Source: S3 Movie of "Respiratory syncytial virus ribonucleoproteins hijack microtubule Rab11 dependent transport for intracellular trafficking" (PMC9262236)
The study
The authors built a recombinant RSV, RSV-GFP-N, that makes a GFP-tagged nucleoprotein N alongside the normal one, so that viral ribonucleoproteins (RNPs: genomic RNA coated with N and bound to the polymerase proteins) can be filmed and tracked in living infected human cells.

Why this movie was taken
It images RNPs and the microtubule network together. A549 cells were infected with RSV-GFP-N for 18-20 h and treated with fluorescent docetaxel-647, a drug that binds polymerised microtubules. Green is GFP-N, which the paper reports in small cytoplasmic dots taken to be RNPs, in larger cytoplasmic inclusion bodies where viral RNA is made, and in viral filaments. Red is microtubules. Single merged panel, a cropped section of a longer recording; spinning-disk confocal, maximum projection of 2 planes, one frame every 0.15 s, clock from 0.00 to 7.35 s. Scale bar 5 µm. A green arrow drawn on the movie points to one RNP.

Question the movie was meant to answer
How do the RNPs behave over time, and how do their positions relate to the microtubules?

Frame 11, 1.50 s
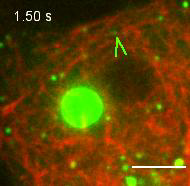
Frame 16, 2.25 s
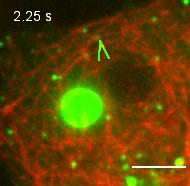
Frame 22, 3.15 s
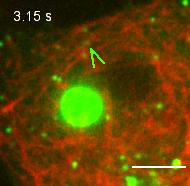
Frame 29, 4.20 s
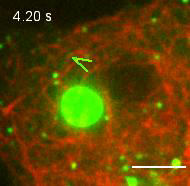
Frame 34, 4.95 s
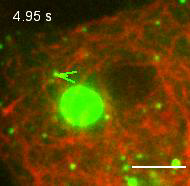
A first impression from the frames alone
The arrowed RNP slows and turns at a microtubule junction occupied by a parked N spot. A faint, almost stationary GFP-N spot is present where several microtubules appear to converge, through nearly the whole movie. The arrowed RNP slows to its lowest speed as it approaches within about 1 µm (2.4-3.0 s), overlaps the spot at about 3.45-3.75 s, and dips again at 3.60-3.90 s before leaving in a new direction along the oblique filament. The notes proposed a crossing but did not see one; this site is a candidate. Known from other work: cargoes can pause, turn or switch tracks at microtubule intersections. Inference: a parked RNP there may itself be a cargo stalled at the crossing.

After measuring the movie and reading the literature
Moving virus particle slows near a parked spot
One fluorescent respiratory syncytial virus particle slows for about half a second and bends gently while passing a parked spot, but it stays about 0.8-0.9 µm from that spot, and the cause of the slowing cannot be tested in this movie.

The test that matters cannot be run: many RNPs at resolved microtubule crossings. This is one particle, one pass, in one cell, and none of the three other movies I opened has a microtubule channel. I can say what this particle did, not why.

RSV RNPs travel along microtubules in bursts. The first reader saw one slow near a parked N spot, overlap it, and leave in a new direction. I tracked the RNP itself, because the drawn arrow is green too.

The parked spot is real and lies where red filaments converge. The slowing is real: 0.95 µm/s at 2.70 s, against a median of 2.18 over the track, or 1.91 if I keep only frames free of overlap with bright neighbours. But the RNP is then 1.35-1.9 µm from the spot. It never comes closer than about 0.8-0.9 µm, and is faster by then. The apparent overlap is the arrow covering the spot. The path bends by about 28 degrees, gradually: an arc fits somewhat better than a corner, and the best corner would be 2.1 µm from the spot.

Such dips are common. In two control movies, 11 of 36 automatically chosen runs dip below half their median speed, 0 of the 11 within 1 µm of a slow spot, and runs are not slower within 1 µm (p = 0.63 and 0.97). Distances under 0.5 µm were hardly sampled. Nocodazole gave no fast runs. The same particle later averages 4.3 µm/s on a chord passing within 0.4 µm of two brighter spots.

Some measurements go against my reading. The dip lies 0.2-0.5 µm from red branch points. Speed near branch points is lower wherever it could be measured, though shift tests give p = 0.02 to 0.64 depending on settings. The best corner sits at the start of the dip. Speed correlates with distance from the spot in this track (nominal p = 0.02, autocorrelated), although the shift test does not support it (p = 0.32). One control movie shows lower raw speed at 0.5-1 µm; the other shows the opposite.

The source paper reports intermittent motion and no quantitative trajectories in two colours; its Fig 4a seems to end before the dip. Pausing and switching at microtubule intersections is known for endolysosomes.

Seen: a brief slowing and gentle bend, away from the spot. Untested: a crossing, filament switching, depth. I favour ordinary intermittent transport (about 65%), with a crossing elsewhere as the main rival (about 25%).

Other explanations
(1) Slowing and bending at another crossing or branch near (92-98, 36-42) px, about 25%. For: slow frames 0.18-0.48 µm from branch points; best hinge at (97.6, 36). Against: 9-21% of the cell is that near one; closest approaches to a branch point within 0.5 µm in frames 1-32 number 2 to 4 depending on threshold, and only 1 of these is the main dip (others 2.31, 2.07 and 1.71 µm/s). Shift p on all frames 0.07, 0.44, 0.02; on clean frames 0.18, 0.64, 0.14, and with the f1-32 red image 0.18 and 0.07, the third threshold leaving no near samples. Not robust. (2) Parked spot as obstacle or stalled cargo at the same filament, about 4%: no contact in projection; speed is rising at closest approach. Whether the spot itself is stalled at a crossing is untested; it lies 0.24-0.30 µm from a branch point at some thresholds and 1.65-1.74 µm at others. (3) Motion in z shortening the projected steps, about 5%: cannot be excluded. (4) Annotation artefact: explains the claimed overlap, but not the dip, about 1%.

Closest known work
Nearest: PMC5482975 (opened at key passages): endolysosomes pass, pause, switch or reverse at microtubule intersections; pausing occurs when vesicle size is comparable to the spacing, pauses of about 6 s; it cites Bálint et al. 2013, which I did not find. Same: cargo slowing or turning at crossings. Differs: many events, super-resolution and real pauses; here one slowing of about 0.6 s and no resolved crossing. Left as new: only that the cargo is an RSV RNP, and that is not shown. PMC10645962 (opened): cargo jams at cytoskeletal intersections, label-free. PMC3573032 (opened): simulations of switching at crossed filaments. PMC3120830 (opened): influenza vRNPs move intermittently along microtubules. PMC9262236 (source, opened): intermittent RSV RNP motion. PMC13456277 (opened): no match for pause, junction, intersection or intermittent. PMC6946661 (search abstract only): infection alters Rab11A motion.

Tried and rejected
Arrow tip as proxy for the RNP: rejected, it lies beside the runner and covers the spot. Per-frame separations from the bright pair in frames 33-36: withdrawn, because the arrow and the pair cannot be separated from the runner and one position may be a neighbouring spot; replaced by the frame 32-37 chord. The whole-track peak speeds and the frame-36 branch-point pass (4.03 µm/s) rest on those positions and are no longer used. Branch-point test: unstable; one setting left no near samples (its printed p of 0.0 is meaningless). Arc against line: frames 8-32 favour the arc strongly (0.61 vs 2.29 px rms), frames 14-30 weakly (0.44 vs 0.62), frames 1-22 hardly (0.90 vs 0.94). There is a local heading swing of about 20 degrees during the dip (198 to 222 and back to 205, frames 15-20), at steps small enough for localisation noise to matter. Other-movie runs were picked automatically and not checked by eye; under 0.5 µm there was 1 sample in S6 and 0 in S10. S1, S2, S4, S5, S8, S9 and S11 were not opened. The first 'clean frames' script stopped with an error after its first part and was rerun.

